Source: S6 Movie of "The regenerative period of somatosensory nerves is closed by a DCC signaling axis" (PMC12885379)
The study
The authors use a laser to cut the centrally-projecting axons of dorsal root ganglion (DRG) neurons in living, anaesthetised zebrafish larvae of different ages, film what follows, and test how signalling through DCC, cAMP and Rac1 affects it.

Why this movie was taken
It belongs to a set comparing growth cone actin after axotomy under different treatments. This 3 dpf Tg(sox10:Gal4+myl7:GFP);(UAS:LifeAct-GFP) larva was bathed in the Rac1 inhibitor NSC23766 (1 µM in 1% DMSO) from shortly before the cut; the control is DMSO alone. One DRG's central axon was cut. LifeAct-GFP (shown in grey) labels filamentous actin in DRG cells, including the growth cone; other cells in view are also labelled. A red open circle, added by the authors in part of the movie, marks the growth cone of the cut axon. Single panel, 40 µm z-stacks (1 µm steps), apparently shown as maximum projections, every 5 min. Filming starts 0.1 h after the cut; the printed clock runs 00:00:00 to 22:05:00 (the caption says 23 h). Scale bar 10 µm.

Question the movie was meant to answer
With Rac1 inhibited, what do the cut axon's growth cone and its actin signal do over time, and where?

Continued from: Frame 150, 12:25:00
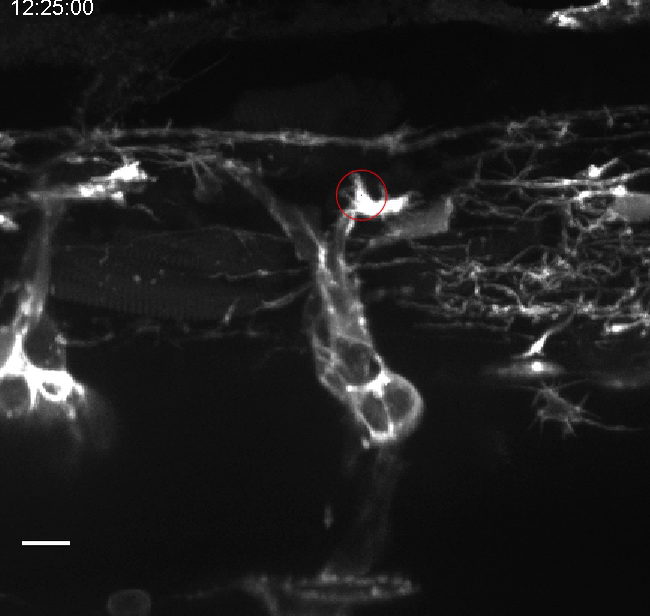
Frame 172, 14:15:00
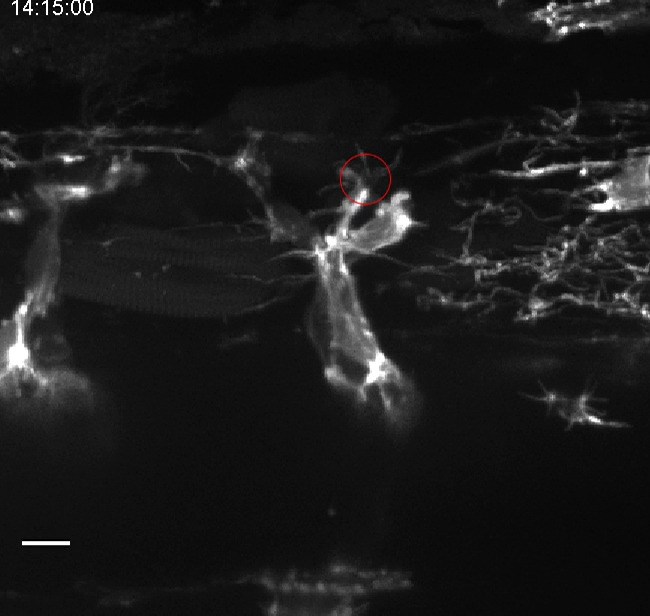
The circled growth cone gives up its large actin assembly and returns to exploring. The dense mass lasts through 12:45, but by 13:00 its arm along the cord axis is gone and LifeAct drops to a thin upright tip. The tip forks, fans out dimly, and by 14:15 carries a small focus with fine, filopodia-like spikes, one ending close to the dorsal tract. The tip region gains only about 3 µm. The mass dispersed without visible entry, but the boundary lies deeper in the tissue and is unlabelled, so a side-on projection cannot tell a failed invasion from a small entry in depth.

As the mass fades, the oligodendrocyte-lineage cell concentrates actin at its rear, away from the stump, through 13:40. Its body then pulls in roughly 10 µm, rounds up and abuts the stump's fork, again fitting rear contraction. A similar switch occurred around 10:10, so part of the L-shaped mass may have been glial after all.

The second arm thins into two nodes joined by a narrow strand, favouring a remodelling glial bridge. The lower ganglion fades, probably by shifting in depth.

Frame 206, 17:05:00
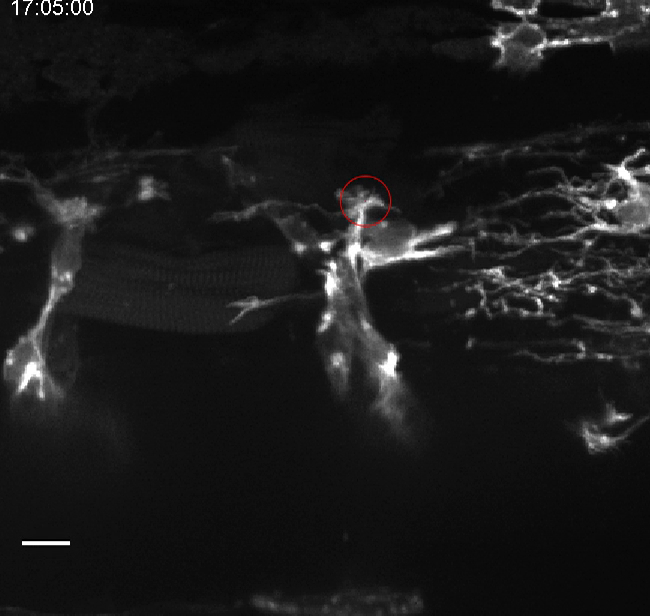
The circled growth cone rebuilds a dense actin core, then lets it go, again without visible entry. Its tip is dim at 14:45, but by 15:10 LifeAct fills the tip and its shaft, staying intense and compact through 16:35 before opening into a smaller, dimmer cap by 17:05. Allowing for drift, the tip makes no clear advance. Because the core sits on the stump's shaft while the adjoining oligodendrocyte-lineage cell is dim, it is probably largely axonal. It could be an invasive attempt or an adhesive, contractile stall.

The growth cone region also sends a process sideways, more than 20 µm long by 15:40 and later thinner, so filament extension continues under NSC23766 while dorsal progress fails.

The glial cell loses its cortical patches by 15:10, then from 16:10 sends out processes away from the stump, becoming two thick, actin-rich arms; it may be repolarising to leave. The second arm loses its apparent connection to the dorsal tract, whose bridging segment also fades, either through retraction or depth shift, weakening the case for a stable route.

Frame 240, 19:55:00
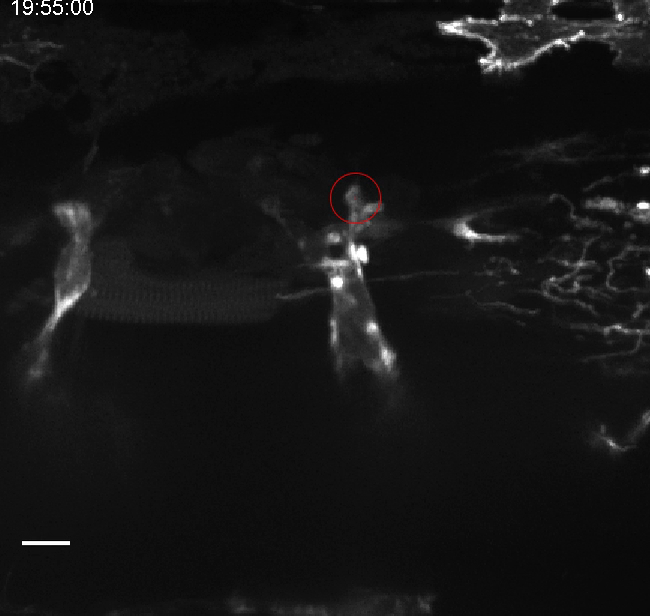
The circled growth cone remains stalled and its actin focus weakens. Its cap becomes a small knob by 18:30, briefly brightens at 19:00, then is a dim, patchy finger by 19:55, with no clear advance or entry. LifeAct instead concentrates farther back: the stump's shaft is intense at 17:35-18:00 and resolves into rounded clumps by 19:25-19:55. This could reflect contraction, or actin reassembling behind a poorly supported tip. A thick process already points sideways from the stump's base by 17:30, and long, fine spikes leave the growth cone region and the base from 18:00, peaking around 18:30-19:00, so filament extension continues under NSC23766 but is misdirected.

The adjoining oligodendrocyte-lineage cell loses its two thick arms by about 18:00, dimming without leaving, which weakens my suggestion of repolarisation. Beyond it, a hooked process from the neighbouring segment thickens by 19:25; by 19:55 a bright crescent lies there, possibly its leading end.

The second arm becomes a faint strand and the dorsal tract fades. Depth shift probably contributes, since a superficial dorsal cell stays bright and spreads.

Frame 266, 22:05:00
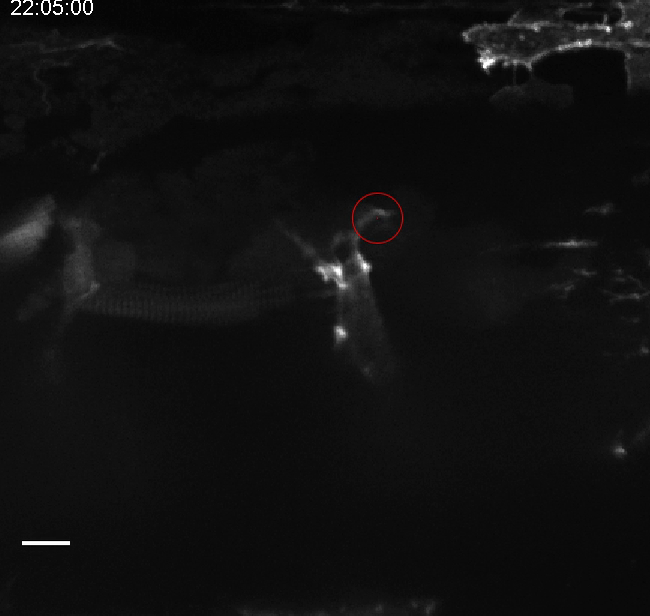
The cut axon ends the movie without visible cord entry, and its growth cone turns aside instead of moving dorsally. The upright finger fades while a side lobe gains LifeAct by 20:40; by 21:45 this lobe has become a bent process along the cord's long axis, and at 22:05 only a dim, thin arc remains. Once drift is allowed for, the tip gains no dorsal ground, but it has not withdrawn to the ganglion either. Actin has thus probably been redistributed into a sideways protrusion while the original front disassembled. Under NSC23766, protrusion and repeated actin concentration persisted for most of 22 hours; a side view cannot show whether the tip crossed the boundary in depth, and one treated animal cannot tie its behaviour to Rac1.

The bright crescent spreads by 20:15 and becomes a thin fork by 20:40, joined to the adjoining glial cell, so it was probably that cell's process, not the neighbour's leading end. Rounded clumps at the stump's base resolve into bright borders, and the second arm persists. Widespread later fading, including the neighbouring ganglion, probably reflects depth shift, so the tip's final dimming may not be actin loss.

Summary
DRG neurons connect skin to spinal cord, so a cut central axon must rebuild an actin-driven growth cone and re-enter the cord. Here, with NSC23766 present, LifeAct gathered in the stump within 10-20 minutes and a probable growth cone emerged. It cycled between spikes, lobes and withdrawn knobs until about 02:10, then gained 5-6 µm by 02:40; the authors' circle first appears at 02:20. It turned along the cord's axis by 05:10.

An oligodendrocyte-lineage cell migrated to the stump, moving about 20 µm by 04:05 and meeting it, in projection, by about 05:40. A first, probably glial, flare faded at 06:15. Dense actin then filled the circled site from about 06:25 to 09:30, again from 11:00 to 12:45, and more clearly on the stump from 15:10 to 16:35. Each mass shrank or dispersed without visible entry. A second arm grew from the stump, making it Y-shaped by 07:55. After 18:00 the tip weakened, and at 22:05 a thin arc lay sideways. Late fading probably includes a depth shift.

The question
With Rac1 inhibited, the growth cone re-formed, kept protruding and repeatedly concentrated actin at or just behind its tip for one to three hours at a time. It advanced mainly in the first seven hours, then held its place near the cord without visible entry (02:10, 05:10, 12:25 and 22:05). The DMSO movie differs: its growth cone stayed small, ran about 30 µm dorsally on a thin shaft between 06:25 and 11:45, then lost over half of that, and never built a large bright mass. Published foci last about 26 minutes in untreated cut axons and about 40 in development (PMC6996490). Long foci with little withdrawal therefore fit the idea that Rac1 dismantles invasive actin (PMC6362287).

The movie answers partly. The early sequence is clear, but from about 05:40 to 14:15 glial overlap obscures ownership of the actin, and a side-on projection hides contact and entry depth. One animal per treatment, with different display scaling, cannot prove a Rac1 effect, and drug efficacy is not shown.

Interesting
1. A probable oligodendrocyte precursor concentrates actin at its rear, advances to the stump and stays nearby for hours (04:05-19:55). It may respond to injury and either support or block the growth cone, but precursors normally visit the entry zone at this age (PMC9207214), and a similar-looking process crosses the regrowing axon in the DMSO movie. The approach is clear; identity and effect are uncertain. Two-colour neuron and olig2 reporters, uncut controls and ablation of this cell would test this.

2. The stump grows a second arm that touches the neighbour's dorsal tract in projection by 07:55, then thins. It could be a misrouted axon or a glial bridge; I moderately favour glia. Separate neuronal and glial labels, with single-plane analysis, would decide.

3. A process from a neighbouring segment extends past the growth cone by 03:25, breaks up and falls back by about 05:40, then regrows and appears to join the far tract by 12:25, while the cut axon stays at the boundary. Longitudinal growth within the cord may differ from entry, perhaps in its need for Rac1. Regrowth is clear, axonal identity moderately likely. Photoconverting the neighbouring DRG, with and without NSC23766, would test it.

